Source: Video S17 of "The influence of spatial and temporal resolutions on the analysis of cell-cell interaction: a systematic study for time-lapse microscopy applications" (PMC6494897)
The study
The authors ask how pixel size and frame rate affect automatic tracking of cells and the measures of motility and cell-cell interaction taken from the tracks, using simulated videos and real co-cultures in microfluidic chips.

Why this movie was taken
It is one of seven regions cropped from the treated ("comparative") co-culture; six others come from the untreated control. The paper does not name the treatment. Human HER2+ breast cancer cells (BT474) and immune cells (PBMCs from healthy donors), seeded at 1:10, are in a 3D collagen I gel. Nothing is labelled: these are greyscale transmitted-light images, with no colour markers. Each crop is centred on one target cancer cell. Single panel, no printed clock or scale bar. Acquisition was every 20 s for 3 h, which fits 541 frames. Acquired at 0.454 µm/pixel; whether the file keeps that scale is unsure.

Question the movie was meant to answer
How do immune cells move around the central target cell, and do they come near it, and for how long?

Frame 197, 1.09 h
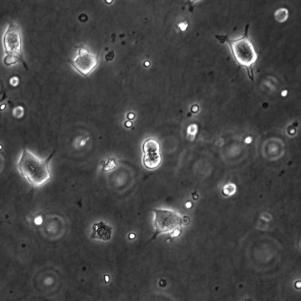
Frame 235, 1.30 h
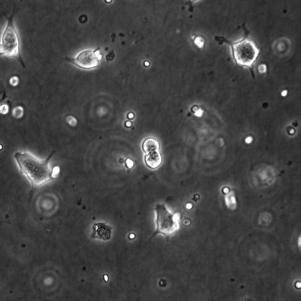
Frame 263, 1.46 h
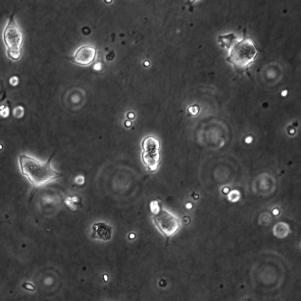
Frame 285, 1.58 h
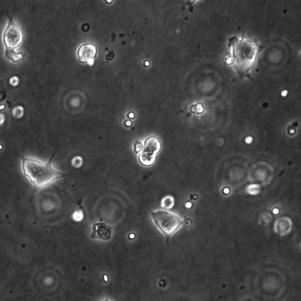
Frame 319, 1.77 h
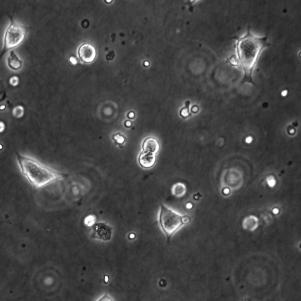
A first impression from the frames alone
The upper-left host rounds when its crawler presses on it and never visibly respreads. Seen: this host was round at the start, grew pointed corners by about 0.5 h and kept an angular shape through 1.46 h. As its crawler presses on its lower side, it becomes round by about 1.54 h. It stays mostly round, with only brief irregularity, through repeated release and return and after the crawler leaves near 2.9-3.0 h. The association spans about 1.9 h, far longer than either target visit. Inference: contact-linked loss of matrix adhesion, early sublethal injury or mitotic rounding would all fit. The initial round state shows it can round without that crawler. The target at the crop centre therefore may not be the most engaged cell.

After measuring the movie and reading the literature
Cancer cell rounds up again; immune contact unproven
A cancer cell rounds up minutes after an immune cell returns to it and stays round to the end of the film, but two of the four cancer cells seen to round up did so with no immune cell touching them, so the contact is not shown to be the cause.

What comes first is what could not be tested: whether contact causes or prolongs rounding. There are no labels, too few events, and only 5-13 min of film after the immune cell leaves.

The first reader described the cell correctly. The upper-left cancer cell starts round, puts out corners and a tail from about half an hour, is reached by a crawling immune cell at about 1.05 h and is round by about 1.6 h. Its area goes from about 490 to 620 px before contact and back to about 520, then 460 px. The association lasts about 1.7-1.85 h, against two visits of about 18 min to the central target. Drift and repeated frames do not explain it.

One measurement favours contact. On the side of the host away from the crawler, the edge is steady through f275 and retracts from f276, about 2.3 min after the crawler returns at f269. My earlier impression that retraction began during the gap was wrong. Yet about 23 min of earlier contact produced no rounding.

The comparison cells weaken the causal reading. I scored 12 cells by eye in S17 and five other movies. Four rounded fully from a spread or pointed shape: two in contact (this host and the S12 target) and two without (S16 cell E and the untreated S8 target). S17's left host also became compact without in-focus contact and respread. Of five clearly spread hosts that were contacted, two rounded and stayed round and three did not. The S12 target even extended processes while touched. This host was round before any contact.

Persistence is the remaining hint. Both cells that rounded in contact stayed round about 1.4 h, while neither contact-free rounder did. But three other cells (S18 A, S12 lower, S6 target) were round for most of the film without sustained contact, and a round cell may simply be easier to circle. 'Never respreads' has little force, since initial spreading took half an hour to begin.

No death or division is visible; sublethal injury is untested. The source passages, Figure 6 and supplement text do not analyse host shape. The nearest opened paper shows reversible interphase rounding within about 15 min after partial de-adhesion (PMC10165398); serial non-lethal immune contacts are also known (PMC8410835). I judge spontaneous shape cycling about 65% likely and a contact effect about 25%. The useful residue is that films like these need contact-free hosts as controls, and that in this crop the central target was contacted for less time than this host.

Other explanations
1. Contact-linked loss of adhesion or prolonged rounding, about 25%. For: onset ~7 frames after recontact; S12 target rounds in contact and stays round. Against: ~23 min of earlier contact without rounding; S12 target extended processes during contact; 3 of 5 contacted spread hosts did not round and stay round; 2 of 4 full rounders had no contact.
2. Immune injury, early or sublethal, about 5%. For: known in another system (PMC8410835). Against: no blebbing, swelling or loss of phase contrast to f541. No damage label exists.
3. Mitotic rounding, about 5%. For: smooth bright round cell. Against: no visible plate or division in ~1.4 h; the cell was also round for its first 0.5 h.
4. Focus, drift or repeated frames, under 1%.

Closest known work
Nearest: PMC10165398 (opened, passages). HeLa interphase cells round over ~15 min after partial loss of adhesion and can respread. Same: non-mitotic rounding on this timescale. Differs: enzyme-induced, flat substrate, no immune cells. What is left as new is only one BT474 cell in collagen whose rounding followed renewed immune contact, without causal proof.
PMC8410835 (opened, passages): serial T-cell contacts deliver reversible sublethal damage; non-lethality required at least 3 h of survival after detachment. Here under 15 min.
PMC7203117 (opened, passages): BT474/PBMC chips with and without trastuzumab; immune tracks; drug said to increase interactions.
PMC8034728 (opened, passages): apoptosis mapping on tumour chips.
PMC7614879 (abstract in search only): mitotic rounding and respreading.

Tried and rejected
Local-variance segmentation merged debris with the host. Aspect ratio failed when the crawler merged. By eye retraction seemed to start in the contact gap; the left-side measure went against this and I withdrew it. S12 and S16 automated masks sometimes merged neighbours, so cells were scored by eye, unblinded, at 11-18-frame sampling with finer checks for three events. Contact means in-focus touching; cells above or below may be missed. S16 E's second rounding (~f210-276) has overlapping defocused cells and is not counted as contact-free. S12's top cell was excluded (cut by the border).

